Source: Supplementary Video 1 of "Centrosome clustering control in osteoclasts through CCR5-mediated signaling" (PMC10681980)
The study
The authors compare osteoclasts, the multinucleated cells that resorb bone and form by fusion of monocyte/macrophage precursors, from wild-type and Ccr5-deficient mice. They examine the cells' internal organisation and function.

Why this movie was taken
It belongs to the live imaging of nuclei during osteoclast differentiation and maturation. Mouse bone marrow cells were cultured with M-CSF and RANKL, and stained with Hoechst 33342 for 10 min before imaging. Blue is Hoechst (DNA, nuclei); grey is the phase-contrast image of the cells. Single panel, 512 by 512 pixels, with no labels, clock or scale bar in the frames seen. The paper states one image every 10 min; many file frames are repeats (about 294 distinct). The supplement describes wild-type and Ccr5-deficient recordings together; from the file order this is probably the wild-type one, but the genotype is not marked and is unsure.

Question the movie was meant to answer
How are the nuclei positioned within multinucleated osteoclasts, and does their arrangement change over time?

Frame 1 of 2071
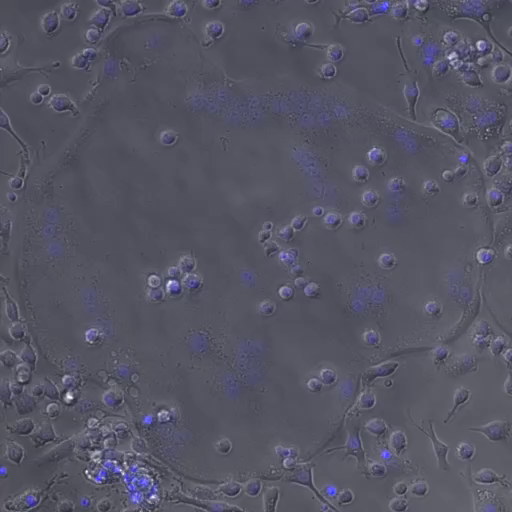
A giant, already fused osteoclast dominates this culture. M-CSF keeps the bone marrow macrophage precursors alive, and RANKL drives them to express the fusion and bone-resorbing machinery. They merge their membranes but keep their nuclei, so one cytoplasm comes to hold dozens. In osteoclasts on glass or plastic, an actin podosome belt usually anchors the periphery, while microtubules and motor proteins position the nuclei; none of these is labelled here. The recording asks whether that shared cytoplasm holds its nuclei in a stable pattern or keeps rearranging them.

At the start, the osteoclast is spread very thin, bounded by a continuous, smoothly curved edge. Its Hoechst-stained nuclei are not in one ring: many crowd into an elongated band just inside one margin, a shorter file runs inward from it, and the rest lie in small groups or singly, leaving a broad area nearly free of nuclei. Granular cytoplasm, probably rich in organelles and vesicles, surrounds several groups. Round cells, mostly with one compact nucleus, lie over the osteoclast, and rounded or spindle-shaped cells surround it; many are probably unfused precursors. Clumps with intensely stained, condensed DNA are probably dying cells. A single frame cannot show whether recent fusion or active transport made this pattern.

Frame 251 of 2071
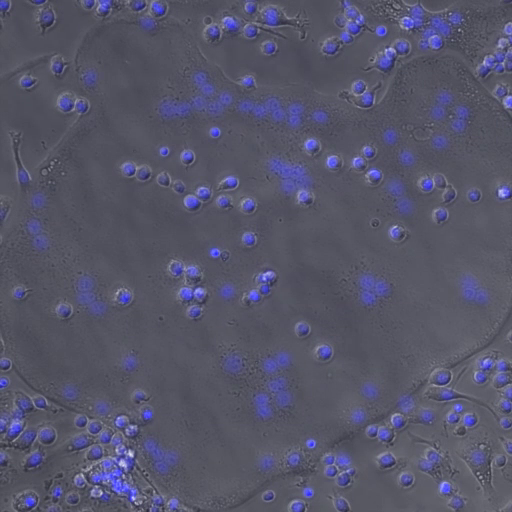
The osteoclast is still growing by fusion. Two partners join at its upper right margin over about the first two and a quarter hours. First, a vacuole-bearing cell with one nucleus, lying against the edge, loses its border and is left inside with its nucleus and vacuoles. Within about another half hour the granular neighbour behind it, by then with four nuclei, also loses its separate boundary, and the shared edge bulges outward around both. Simple overlap is less likely, because no border remains between them. The right and lower right margins also advance, while the upper margin between two lobes draws inward.

The older nuclei keep much of their arrangement over what is probably about four hours. The long band and the small groups persist, but the inner file shortens into a compact cluster. The newcomers have not joined the band. This pattern suggests local anchoring with slow regrouping, perhaps through microtubules and motors, rather than free mixing. By contrast, the round cells above move widely, so they remain separate cells.

Hoechst signal rises in the osteoclast's nuclei and the mononuclear cells alike, most simply through continued dye uptake rather than DNA synthesis.

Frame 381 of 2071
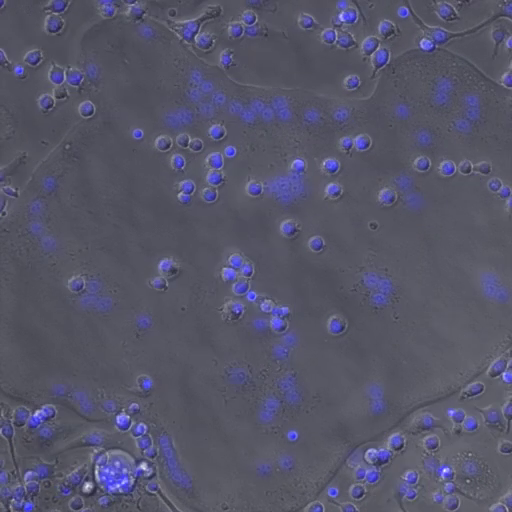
The osteoclast is rearranging its nuclei locally, without exchange between the main groups, over what is probably just over two hours. The inner cluster packs into a tighter patch, and the loose group beside the lower left margin becomes a narrow file parallel to that edge. Scattered nuclei also move: two near the lower right margin pair up, and the single nucleus near the centre travels toward the lower central groups, while the long band holds its place. Such selective movement argues against bulk cytoplasmic flow and fits local microtubule- and motor-based positioning, though neither is labelled.

The right margin keeps spreading, and the nearby nuclear group follows it outward. Beyond the upper right lobe, a granular multinucleated neighbour stretches into thin strands and withdraws. It keeps its border, and the lobe gains no nuclei, so fusion there is unlikely. The vacuole brought in by the earlier partner disappears, while that partner's nucleus stays.

Outside the lower left margin, the DNA-rich clump rounds into a smooth sphere holding many intensely stained bodies, probably a dying multinucleated cell that has detached and swollen.

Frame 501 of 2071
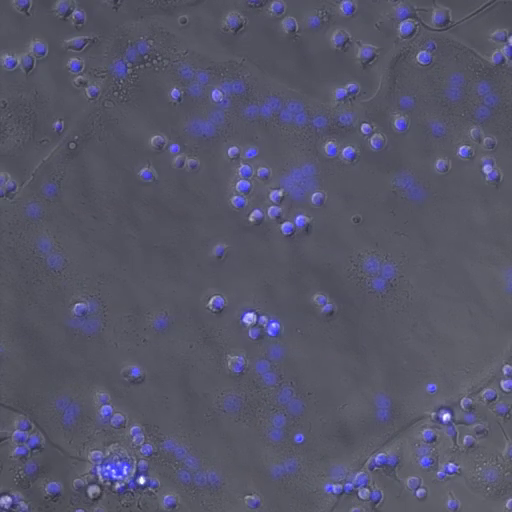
The osteoclast probably takes in a single precursor at its upper left lobe. Late in this interval a round mononuclear cell at the lobe's edge flattens and loses its bright outline within about 20 minutes. Its well-stained nucleus then lies in line with two fainter nuclei already there. These two draw together beside it, and vacuoles and coarse granules collect around all three without a separate border. Fusion of one mononuclear cell fits best; a cell merely spreading over the lobe is not fully excluded. The trio stays apart from the long band, as did the nuclei gained in the earlier fusions.

Elsewhere, over about two hours in all, the osteoclast loosens some groups and tightens others. The compact file at the lower left opens into separate nuclei as that margin advances, and the left-hand file splits, while central nuclei align with the lower groups in a chain. The inner cluster stays packed, and the right-hand group moves farther outward. Spreading probably pulls locally on nuclei whose groups are held with different firmness.

The dying sphere loses its smooth outline and becomes ragged around its condensed DNA; whether its membrane has broken is unclear.

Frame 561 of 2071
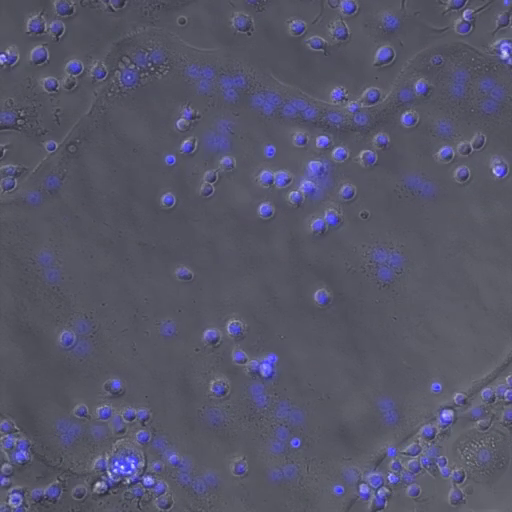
Over what is probably about an hour, the osteoclast draws in its upper margin, and the long nuclear band becomes straighter just inside it. The notch widens toward the right-hand lobe, and the edge sharpens, suggesting local contraction or lost adhesion. Nuclei below the band separate into a compact inner patch. Retraction probably carries the edge-linked nuclei, with less effect on those deeper inside.

The three upper left nuclei now lie among larger, clearer vacuoles inside one continuous lobe boundary, strengthening the case that the third came in by fusion. They still remain apart from the band. The central three-nucleus group, the lower chain and the right-hand lobe's nuclei largely keep their groupings, so the margin reshapes without general mixing.

Round cells drift over the inner cluster and obscure some of its nuclei; this gives no evidence of fusion. At the lower left, the dying body partly regains a rounded outline around its condensed DNA.

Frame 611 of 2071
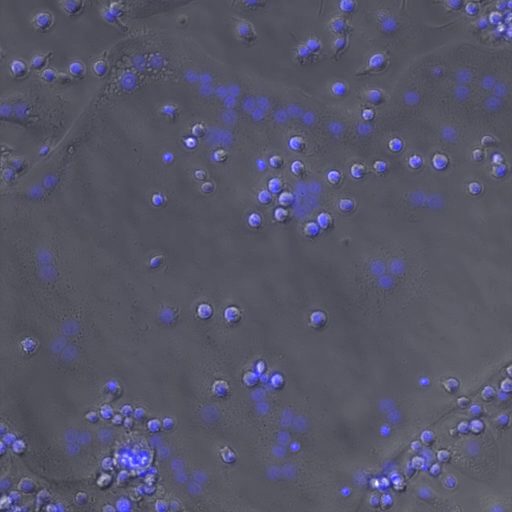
The osteoclast now shifts its nuclei in small groups while keeping their overall arrangement. Over probably about 50 minutes, the long band moves inward by about half a nuclear diameter at its end near the notch, with little further retraction of the upper margin evident. The three-nucleus group and the right-hand inner nuclei move the same way, but the single nucleus left of centre moves oppositely, and the left-hand trio shifts outward. These differing directions argue against field drift or one cytoplasmic stream; locally balanced pulling through microtubules and motors probably fits better.

Round cells move off the inner cluster, exposing a packed set of osteoclast nuclei and confirming that they had only covered it. The upper left nuclei stay among their vacuoles.

The margin and perinuclear granules fade together, consistent with a slight focus change rather than lost adhesion. The dying body becomes ragged again, and its condensed DNA looks more clumped, but membrane rupture remains uncertain.

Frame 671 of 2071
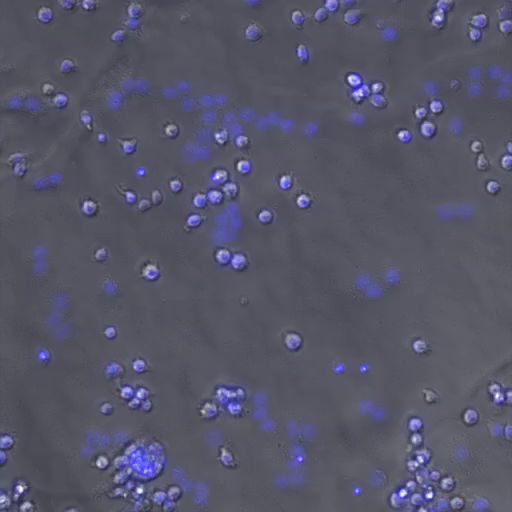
The osteoclast carries its packed inner cluster across the cell interior by roughly five nuclear diameters, steadily and in probably about an hour. The cluster elongates but stays together. Round cells above it travel much the same way and largely keep their formation; left of centre, the single nucleus and two overlying cells move together in a slightly different direction, while the right-hand pair heads outward and spreads apart. This co-movement suggests regional flow of cytoplasm and the actomyosin cortex beneath the membrane, dragging attached cells along. It weakens my emphasis on motor-based positioning alone, and means the round cells' movement is not all their own.

The lower chain shifts little, so the flow is not cell-wide. The long band and upper left nuclei move inward, and the band loosens, leaving only a narrow gap between them. One nucleus of the three-nucleus group separates slightly.

The dying body again has a smooth, rounded outline, so its ragged phases do not establish membrane rupture.

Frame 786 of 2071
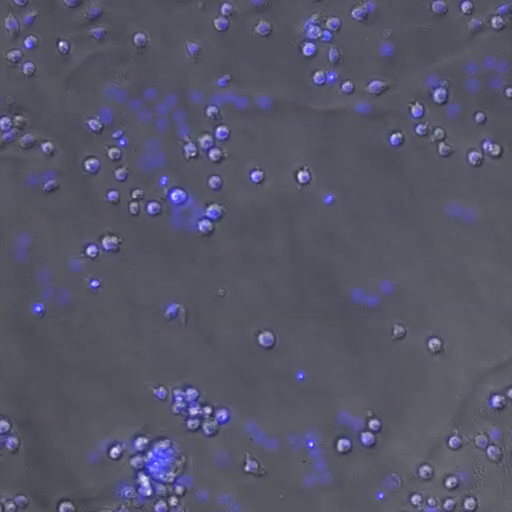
The osteoclast keeps carrying nuclei toward its upper left lobe, but more slowly: the inner cluster covers about three nuclear diameters in what is probably just under two hours. The patch below the long band and the band's end near the notch move similarly, while the three-nucleus group drifts slightly inward the other way. This pattern still fits regional flow of cytoplasm and cortex, with one limit: the round cells above the cluster now split apart and travel unequally, so crawling on the surface must contribute to their paths.

The flow reshapes the groups. Band nuclei close most of the gap to the less mobile upper left nuclei and stack several deep, so these once-separate groups now adjoin. The nucleus by the notch stays behind. The inner cluster flattens into a rosette around a small nucleus-free centre, perhaps organised by shared centrosomes and microtubules, before round cells partly cover it.

Lower down, mononuclear cells gather into one clump but keep separate outlines, showing aggregation rather than fusion.

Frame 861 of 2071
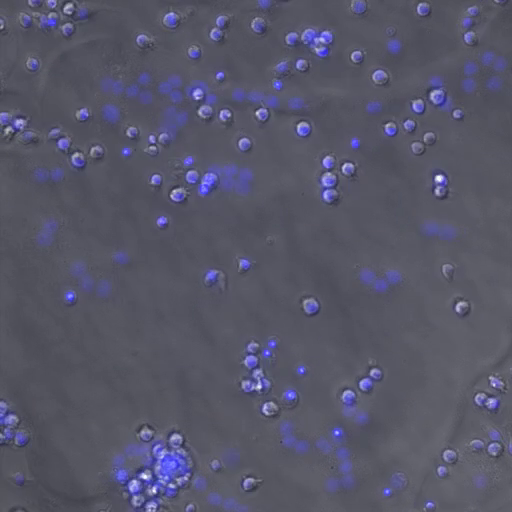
The osteoclast's internal flow changes heading. The inner cluster had been carried toward the upper left lobe, but it now swings toward the notch side, crossing nearly four nuclear diameters in probably an hour and a quarter and moving fastest at the end. It moves as one packed unit, and its nucleus-free centre becomes less distinct, so the nuclei stay coupled. The single nucleus left of centre, the left-hand groups and the lower chain shift the same way, and so do overlying round cells. The right-hand group, which had spread outward, now returns inward.

The outer margins, upper left nuclei and right-hand lobe's nuclei barely move, which excludes field drift. This supports a changing regional flow, probably driven by shifting actomyosin tension, with microtubules perhaps keeping groups together. The patch below the band closes up against it, while the band's free end slides toward the notch.

The mononuclear clump loosens into a file of separate cells, confirming aggregation without fusion. More round cells crowd the dying body, but engulfment is not visible.

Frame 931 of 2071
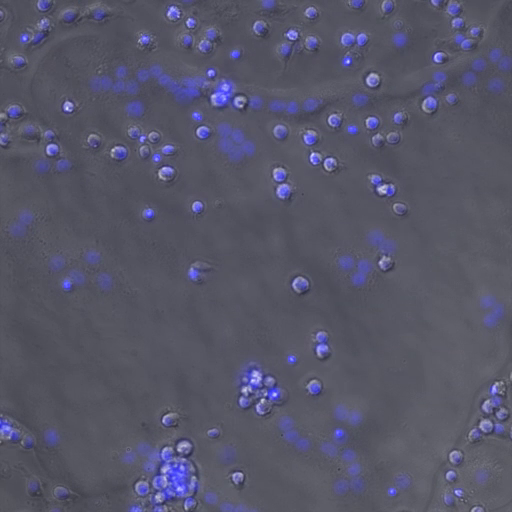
The osteoclast's internal flow now draws separate nuclear groups together, in probably just over an hour. The inner cluster keeps moving toward the upper margin by nearly three nuclear diameters, turning but staying packed, so little space separates it from the band. The patch below the band merges into it, and the band's free end slides past the notch while the nucleus beyond comes to meet it. The nuclei now line the margin almost continuously.

In the right interior, the right-hand group travels about four diameters inward, beside the three-nucleus group, which moves more slowly the same way. Overlying round cells share this heading, favouring cortical and cytoplasmic flow. Another trio enters from beyond the field, so the osteoclast probably extends there; fusion out of view is not excluded. The single nucleus left of centre joins the left-hand group.

The lower chain barely moves. Early local regrouping therefore did not mean permanent separation: upper groups can merge. The mononuclear file clumps again with distinct outlines, so its aggregation is reversible.

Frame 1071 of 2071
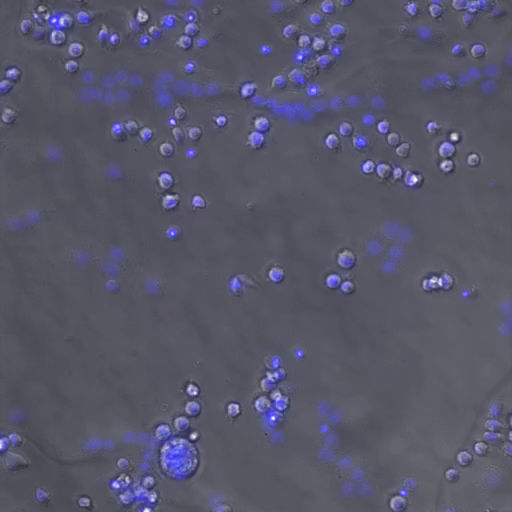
The osteoclast delivers its inner cluster to the upper margin, where the nuclei join the edge-linked row beside the notch. Over probably two hours and twenty minutes, the cluster first narrows into a wedge, and its leading nuclei link up with the row after about 45 minutes, a third of the way through. The rest follow over roughly another hour and spread into a low stack along the edge. Regional flow probably carried the group there, while cortical or microtubule-linked anchoring may hold nuclei at the periphery. Their sequential entry shows that the cluster's long-lived coupling was not permanent.

The upper interior is thus emptier, but the cell has not formed a complete nuclear ring. In the right interior, the two groups now adjoin and move back outward together, while the left-hand group moves inward. At the lower left, the margin draws inward and nearby nuclei extend into a file beside it; the lower chain changes less.

Mononuclear cells leave much of the dying body's surface, exposing an intact, smooth sphere. Their crowding therefore did not lead to its engulfment here.

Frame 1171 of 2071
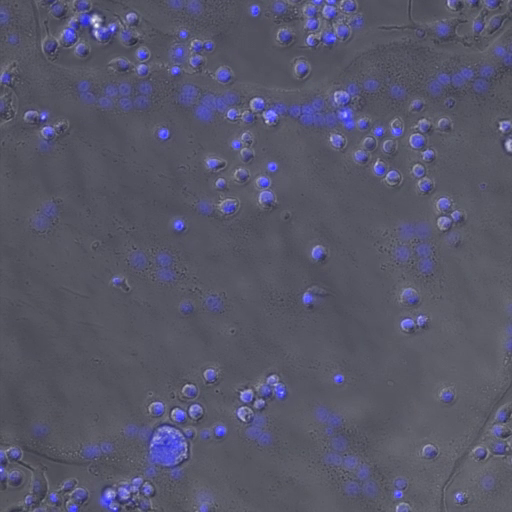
The osteoclast keeps its upper nuclei along the margin while internal flow carries interior nuclei toward the right-hand side, over probably an hour and forty minutes. The lone nucleus below the upper left group travels steadily across roughly seven nuclear diameters, the left-hand group follows by about three to four, and the far-left pair by less. The right-hand group moves slightly outward, whereas the lower chain and right-lobe nuclei hardly shift. This gradient fits regional cytoplasmic and cortical flow better than field drift. Overlying round cells differ widely: some travel with it, but one stays almost still while the lone nucleus passes.

The delivered cluster has not returned inward. Its nuclei slide along the notch toward the right lobe, narrowing the gap there, so peripheral retention still permits lateral movement; probably cortical or microtubule attachments are renewed.

A sharper focal plane shows granules around several nuclear groups, so their earlier fading was not loss. Departing round cells expose osteoclast nuclei beside the lower chain, which is not evidence of fusion.

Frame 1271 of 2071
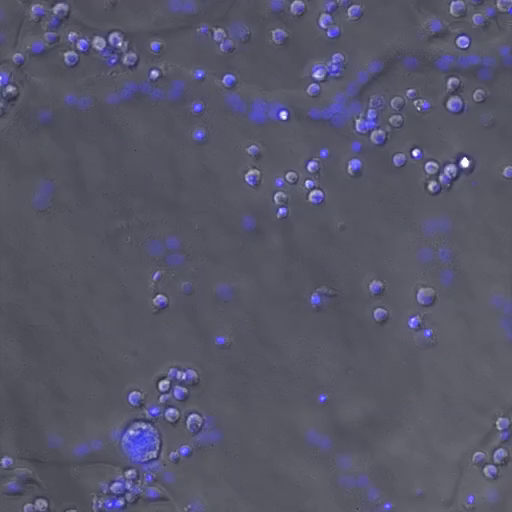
The osteoclast threads its upper nuclei into a nearly continuous edge file over probably an hour and forty minutes. The long band slides about three nuclear diameters toward the notch, and the delivered cluster moves along the notch into a diagonal file joining the right lobe. The upper left nuclei flatten from two rows into an arc. Late and quickly, the lobe's own nuclei shift outward and line up beneath its margin. Peripheral anchoring that permits sliding, probably through cortical or microtubule attachments, fits this better than fixed tethering.

Interior nuclei continue toward the right, with the lone nucleus fastest and the far-left pair heading toward the upper margin. The trio near the dying sphere instead travels about three diameters leftward, alongside clumped round cells. These opposing paths rule out field drift and suggest slow regional circulation, probably actomyosin-driven. The lower interior remains unincorporated, so the ring is only partial. Blurred nuclei and lost granules at the end reflect defocus.

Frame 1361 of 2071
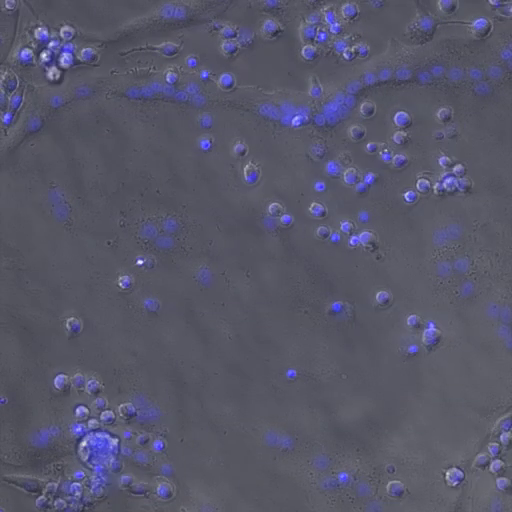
The osteoclast compresses its upper nuclear file while its interior turns as a slow circulation, over probably about an hour and a half. The delivered stack and the band slide further toward the notch, the stack by about two nuclear diameters, and almost close the gap to the diagonal file. That file first bulges inward, then packs against the edge late in the interval. The right lobe's nuclei stay in an orderly row, supporting peripheral retention with sliding.

Lower down, the trio near the dying body moves about four diameters leftward, and the chain, previously almost still, now follows by two to three. The right-hand group moves outward and downward while the left-hand trio rises, fitting one rotating flow, probably actomyosin-driven. The far-left pair reverses inward, so coupling is incomplete.

The dying body travels with nearby nuclei on either side, so it now probably rests on the osteoclast rather than outside it, as I first placed it. Granules reappear as focus improves.

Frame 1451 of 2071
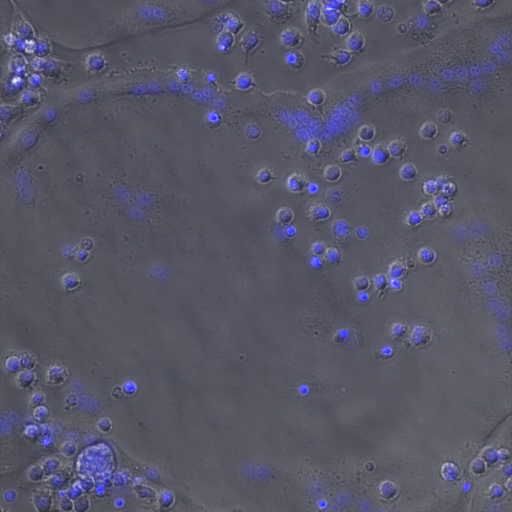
The osteoclast packs the nuclei from both sides of the notch into one V whose point bulges inward, over probably about an hour and a half. The two files meet early. Then a gap of about one nuclear diameter opens between the V and the right lobe's row, as that lobe spreads outward. Converging files probably crowd at this concave edge and spill inward, so edge retention is weaker here.

Elsewhere most interior nuclei move outward by about two to four diameters: left-hand groups toward the left, the lower chain downward, and the right-hand group into a column with its neighbours. This divergence enlarges the nucleus-free centre and fits outward cytoplasmic flow better than my single rotating flow.

At the lower left, the trio passes the nearly stationary dying body and a margin now appears beside it, so my placing it on the osteoclast is uncertain. Above, a multinucleated neighbour spreads but keeps its own edge, showing no fusion.

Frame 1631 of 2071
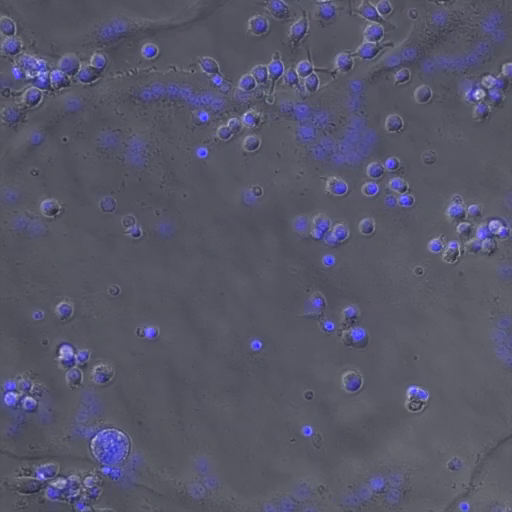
The osteoclast loosens its packed nuclear V into a broad patch that spills farther inward, over probably about three hours. The V opens early into a U and its tip advances about one and a half nuclear diameters, while a thin file still reaches back toward the notch edge. The right lobe spreads outward, and its orderly row bunches into a curved group set back from the margin. The long band hardly moves, so peripheral retention differs by region and is probably weakest at the concave notch.

Elsewhere the nuclei keep shifting outward, as the divergent flow predicted. The right-hand column nears the field edge, and the left-hand trio, reversing its earlier leftward course, climbs steadily three to four diameters toward the band. More nuclei appear along the lower border, probably carried in from unseen cytoplasm, though fusion out of view is possible. The centre therefore stays almost nucleus-free.

Mononuclear cells, some spindle-shaped, line up outside the notch but keep separate outlines, showing contact without fusion.

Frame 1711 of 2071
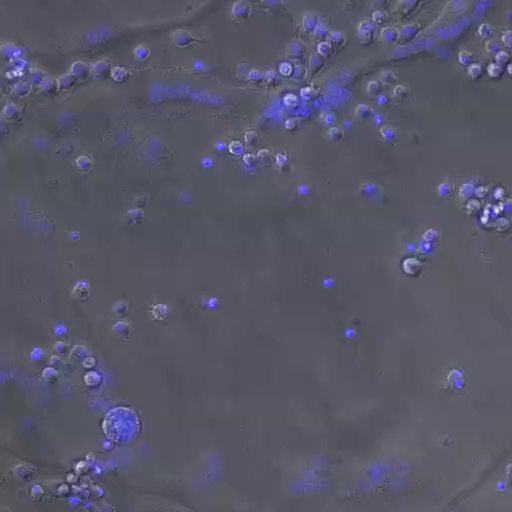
The osteoclast gathers the nuclei that had spilled inward at the notch back against its margin, over probably an hour and twenty minutes. The broad patch first holds its depth. Then its inner tip withdraws by about three nuclear diameters and it packs into a dense band along the edge. By mid-interval, the right lobe's bunched group has drawn out into a tight file beneath its straightened margin. The inward spill was therefore reversible, so retention at the notch is not as persistently weak as I suggested.

Interior flow now heads toward the notch and right lobe: the lone left-central nucleus moves about two diameters that way and the lower groups shift slightly. Overlying round cells travel much farther, several ending above the compacted patch, so cortical flow or their own crawling outpaces the nuclei. The long band barely moves, excluding field drift. Actomyosin contraction toward this margin probably drives the convergence, replacing the earlier outward flow.

Mononuclear cells pile up outside the notch with separate outlines, so fusion is not evident.

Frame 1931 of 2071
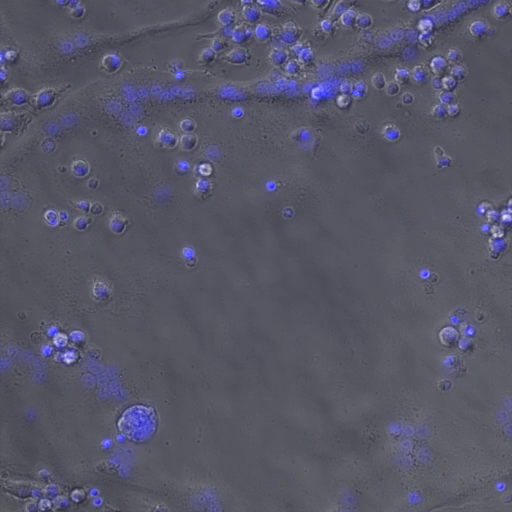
The osteoclast spreads its crowded notch nuclei sideways, so that over probably just under four hours the upper margin comes to hold a thin, nearly continuous file. The compact patch extends about three nuclear diameters toward the long band, which moves ahead of it by about two. The patch still bulges inward midway, then flattens late against the edge. The left-hand trio finishes its climb and joins the band's far end, showing that interior nuclei can be captured at the periphery. Sliding attachment to the cortex or microtubules probably allows both behaviours.

Lower down, adjoining groups separate: one moves about three diameters inward and to the right, while its neighbour heads toward the lower field edge. Overlying cells also diverge, toward the upper left or lower right, so the convergence on the notch has given way to regionally different flows, probably actomyosin-driven. The centre remains nearly nucleus-free, but the ring is still partial. Mononuclear cells outside the notch keep separate outlines, so fusion remains unproven there.

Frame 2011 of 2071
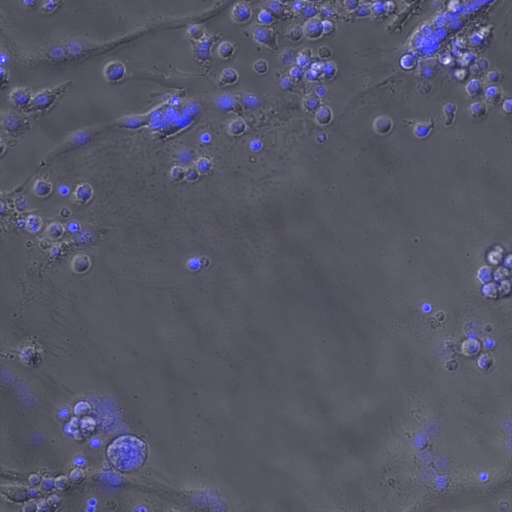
The osteoclast loses its upper edge by contraction and rupture, over probably an hour and twenty minutes. For about half an hour the margin tightens into a raised cable, crowding the file of nuclei within it. Its left part is drawn inward by over a nuclear diameter while the stretch at and beyond the notch straightens outward, as expected of an edge under tension. Then, between two images ten minutes apart, the cable parts near the former notch. Its halves recoil into two compact, nucleus-packed masses, joined briefly by a thinning strand, with two nuclei left beside the left-hand mass and granular traces in the gap. Lost adhesion under actomyosin tension probably explains the slow build-up and sudden break.

A central overlying cell moves back by about one nuclear diameter after the break, consistent with released tension. The nuclei beside the dying sphere move with it, by about two diameters, toward the lower left margin, so that side responds too. The packed nuclei brighten, partly through stacking, but a single nucleus beside them also brightens by about a fifth, so early chromatin condensation or leakier membranes may contribute. No fragmentation is clear, and death is not yet proven. The nearly continuous file was therefore not a stable end state.

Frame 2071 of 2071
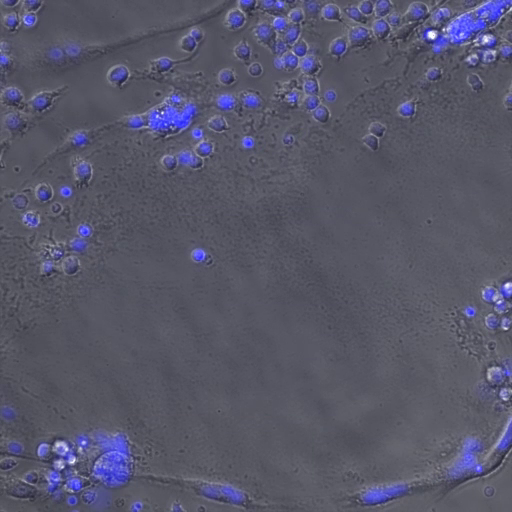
The osteoclast's collapse spreads to its far side. Over probably an hour, the lower nuclei, which had stayed out of the upper rupture, crowd into compact clumps along the lower margin. That margin draws inward from beyond the field, bringing a dense file of nuclei early on, while the loose lower right group slides outward and packs beside the thickened edge. At the lower left the edge pulls back leaving fine retraction fibres, and thin strands link some clumps, so actomyosin tension is probably gathering cytoplasm and nuclei at the rim. Overlying cells near the right and lower left move outward too, but the central one barely shifts, excluding field drift.

The right-hand upper mass smooths and retracts further, and the left-hand one rounds up, as expected after lost adhesion. A single nucleus beside the left-hand mass brightens by about half without spreading, while nuclei of a neighbouring osteoclast brighten only slightly. Stacking cannot explain this; condensing chromatin or a leaking membrane can. The supplement says such recordings ran until apoptosis, so the cell is most probably dying, though no nuclei clearly fragment and division into pieces is not excluded. Granular patches in the vacated area are probably residue.

Across the recording, nuclei repeatedly moved, merged and gathered peripherally, never settling into a stable pattern.

